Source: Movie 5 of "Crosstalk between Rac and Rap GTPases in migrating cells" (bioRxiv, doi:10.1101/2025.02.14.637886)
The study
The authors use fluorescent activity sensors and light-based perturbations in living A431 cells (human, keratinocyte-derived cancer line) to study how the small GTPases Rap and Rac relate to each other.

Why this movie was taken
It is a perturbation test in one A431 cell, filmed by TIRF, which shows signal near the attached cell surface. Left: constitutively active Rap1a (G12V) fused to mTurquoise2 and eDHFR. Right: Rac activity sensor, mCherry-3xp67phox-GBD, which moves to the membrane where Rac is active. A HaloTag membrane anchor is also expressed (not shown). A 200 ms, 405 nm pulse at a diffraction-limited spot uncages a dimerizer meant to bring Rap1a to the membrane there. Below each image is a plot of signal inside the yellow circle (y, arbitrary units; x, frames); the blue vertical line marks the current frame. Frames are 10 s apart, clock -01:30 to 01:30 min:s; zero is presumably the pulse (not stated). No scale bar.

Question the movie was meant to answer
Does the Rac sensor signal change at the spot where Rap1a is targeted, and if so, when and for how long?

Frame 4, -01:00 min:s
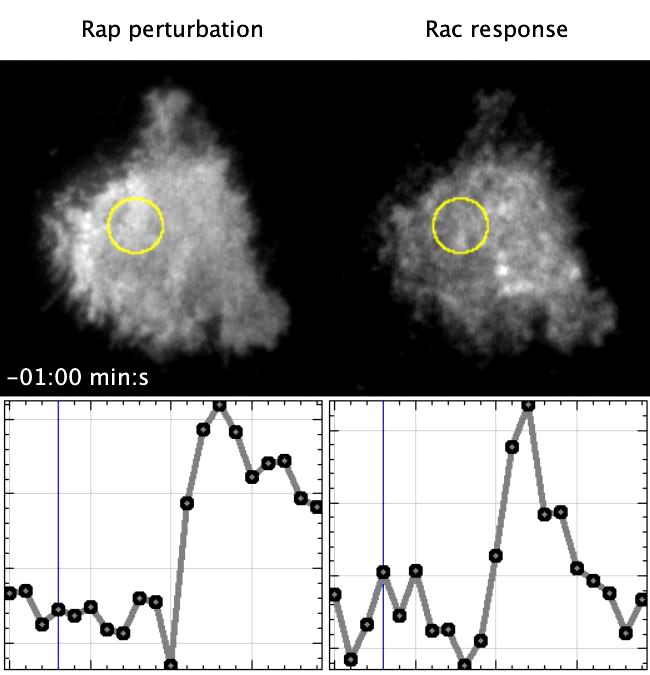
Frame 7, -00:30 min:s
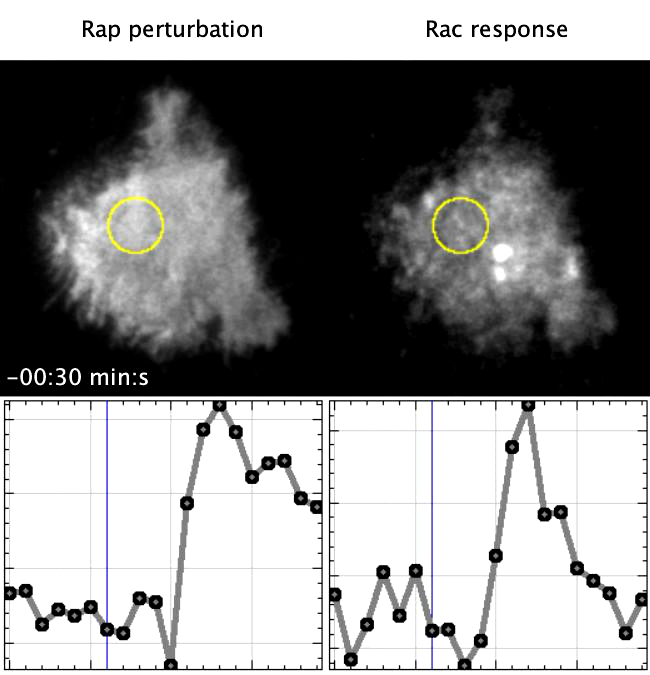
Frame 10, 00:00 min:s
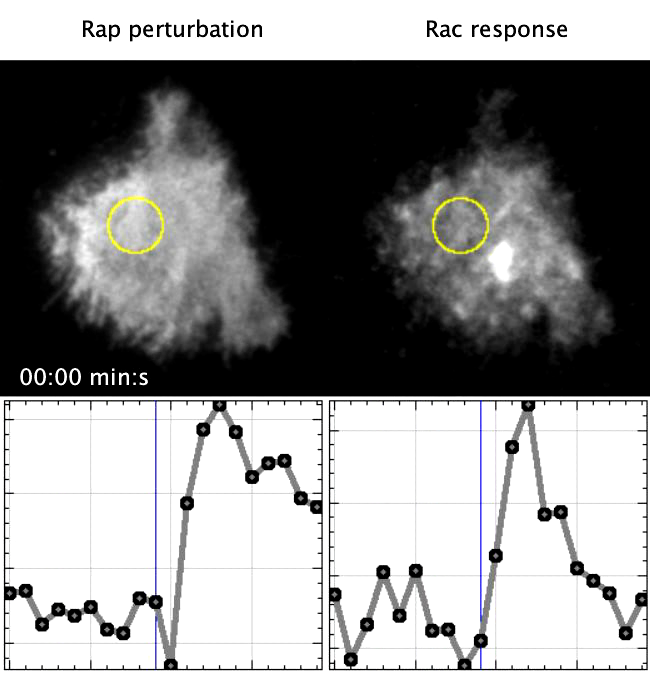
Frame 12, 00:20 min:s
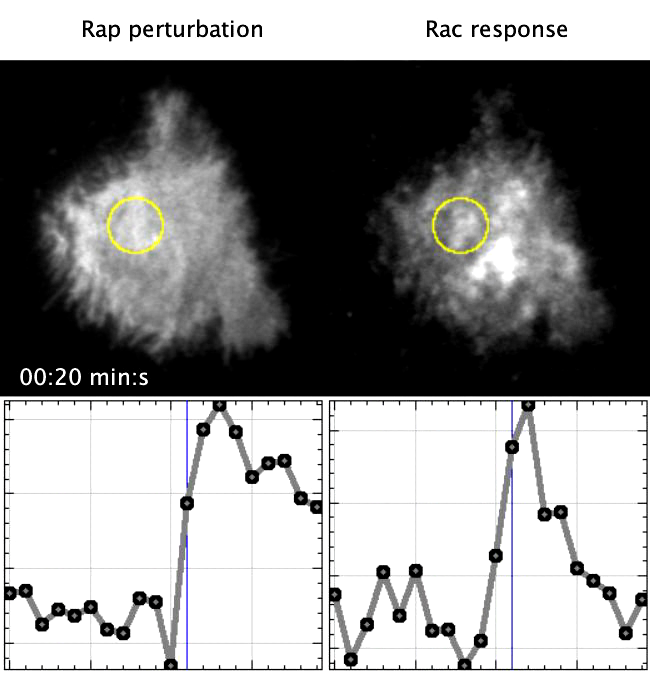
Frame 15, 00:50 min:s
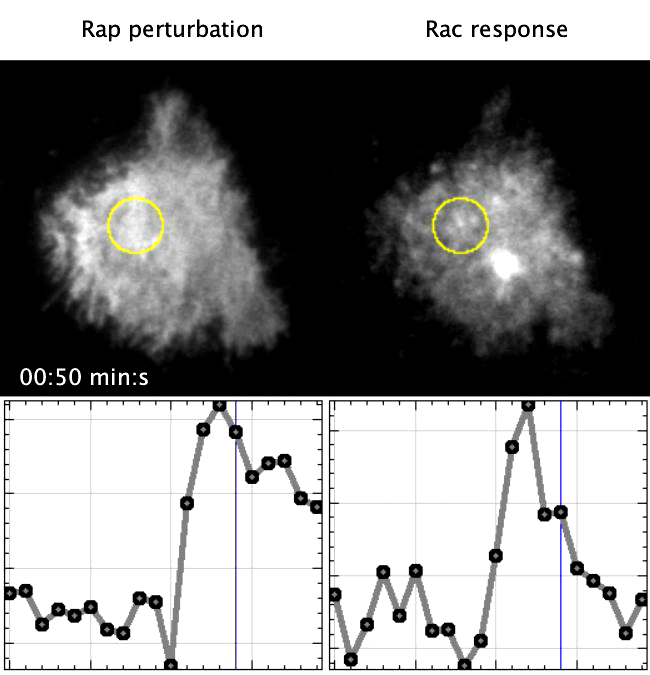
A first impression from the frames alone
Rac sensor starts to rise when Rap1a is at its lowest, with opposite cell-wide changes in the two channels at 00:10. Seen: at 00:10 the Rap1a trace drops to its minimum while the Rac trace makes a clear step up, and the notes record that both changes extend beyond the circle. The local Rap1a gain appears only at 00:20. Opposite signs argue against a simple focus or contact change. Inference: the first part of the Rac rise may not come from local Rap1a recruitment. It could be a fast response to 405 nm light, a spontaneous cell-wide rise, or Rap1a action hidden by bleaching of mTurquoise2. This bears on the causal claim.

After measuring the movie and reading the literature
Rac signal rises while Rap1a signal briefly dips
In one filmed cell the Rap1a signal dips across the cell in the first frame after the light pulse while the Rac sensor edges up, but relative to the rest of the cell both signals rise at the target in the same, next frame; the paper's averaged plot already shows the dip and the early Rac rise.

The question is whether Rac responds before Rap1a arrives. The tests that would decide it (a pulse without dimerizer, an inactive Rap1a followed over time, faster sampling) are not in the material, so causes stay untested. What follows concerns one cell and one pulse.

The raw circle traces do show the reported order: one frame after clock zero Rap1a is at its minimum while the Rac sensor rises, and both changes extend beyond the circle. Pixel measurements agree with the plotted curves.

The two changes differ in strength. The Rap1a drop is the largest cell-wide step down in the movie, with 89% of the footprint falling. The Rac step inside the circle, +8.2% against trend, lies within baseline noise (p=0.10). Outside it is clearer (+5.6 to +7.6%), but it follows a sharp fall two frames earlier and largely restores the earlier level. Against chance, only 0.6% of steps in an undisturbed Rac movie are as large.

The decisive comparison is target against surround. At 00:10 Rac has no target excess, and 27% of 291 overlapping discs elsewhere rise as much. At 00:20 the Rap1a excess is +9.2% and the Rac excess +14.7%, matched by no off-target disc; with a nearer ring they are +6.3% and +9.0%, the latter only 2.6 SD. Target-specific Rap1a and Rac thus become clear together, at 10 s resolution. The reader's inference that the first Rac step is not local is reasonable for this cell; the later, local response is untouched by it.

The dip is unexplained. A rough photon budget argues against cell-wide bleaching (about one excitation per molecule; a check, extinction assumed), and there is no dark hole at the spot. A change of cyan excitation is possible, but the drop is not pure scaling and the image sharpens lastingly, which favours loss of diffuse Rap1a. Up to about 3.7% early recruitment could be hidden.

The paper already plots the pattern: in the Fig. 3d average Rap1a is about -7% and Rac about +8% at 10 s. This suggests that the dip is not peculiar to this cell, and it limits my reading, since that average is not described as surround-corrected and has Rac near its peak at once. The passages read leave this unremarked. Fig. 3e pools five time points and cannot settle a one-frame effect. The same group elsewhere corrected with a volume marker and used inactive Rho with this pulse method.

No other opened movie contains the pulse. This is a caution about a published plot, not a new phenomenon.

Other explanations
Probabilities are for separate parts of the event and do not sum to one.
(a) mTurquoise2 bleached or switched off by 405 nm and spread by diffusion. For: right colour and time; one bead study found reversible loss of mTurquoise. Against: a rough photon budget (180 nW x 200 ms, 600-1200 square microns, assumed extinction) gives 0.2-1.4 excitations per molecule, so a 5% cell-wide loss needs a yield of 0.04-0.2, far above usual yields (established knowledge); another study found <1% reversible loss; no dark hole at the spot. About 15% for the cell-wide dip. Brief local bleaching is not excluded.
(b) Direct 405 nm brightening of mCherry. The same kind of budget argues against a cell-wide +6%. About 5%.
(c) Spontaneous Rac sensor fluctuation as the bulk of the frame-11 step here. For: the preceding -5.8% step; 27% of off-target discs; Movie 4. Against: it is the largest rise in the movie; only 0.6% of Movie 3 Rac steps are as large; Fig. 3d shows an early rise on average. About 45%.
(d) Pulse-triggered Rac response independent of recruited Rap1a. For: averaged Rac is high when Rap1a is lowest. Against: no local excess at frame 11 here; the large local Rac rise accompanies Rap1a. About 15%.
(e) Early Rap1a recruitment masked by the dip and already driving Rac. Compatible with Fig. 3d; at most about 3.7% hidden here. About 20%.
(f) Depletion of diffuse Rap1a by recruitment, including out-of-view membrane. For: persistent distal decrease, persistent sharpening. Against: ventral recruitment not yet clear at frame 11. About 30% for the dip.
(g) Focus or contact change alone. Opposite signs argue against; sharpening of one channel only leaves a small part for optics. About 5%.

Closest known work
Nearest: the source preprint 10.1101/2025.02.14.637886 (opened): same dip and early Rac in the average. Left as new here: only the whole-cell extent and the surround-corrected timing in one cell.
PMC7710677 (opened in part): same group and 405 nm pulse method with mTurquoise2-eDHFR-Rho; control sensors and inactive Rho T19N; fast Rho response. Differs: Rho, U2OS; no dip mentioned in the passages read; figures not viewable.
PMC10724141 (opened in part): same group; TIRF responses corrected with a volume marker; dimerizer added chemically, no light pulse.
PMC10953561 (opened in part): related caged TMP dimerizer; recruitment from near maximal within 5 s to t1/2 of about 10 s.
PMC3066204, PMC3487735 (opened in part): differing reports on mTurquoise reversible photoswitching; neither tests this pulse.
PMC4169462 (listing only): photoswitching artefacts in FRAP.
Searches on Rap1-to-Rac and light-only Rac activation found nothing closer.

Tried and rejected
Plot misaligned with images: rejected. Drift: none above 0.1 px. Repeated frames: none. Background or display rescaling: background flat. Bright Rac cluster as sole source of the cell-wide rise: rejected. Local dark hole at the spot: not seen, core -3.7% against -2.3 to -5.2% in rings 33-140 px. Light-onset step in Movie 6: none. Movie 4 is a poor null for a quiet footprint because protrusion dominates its steps.

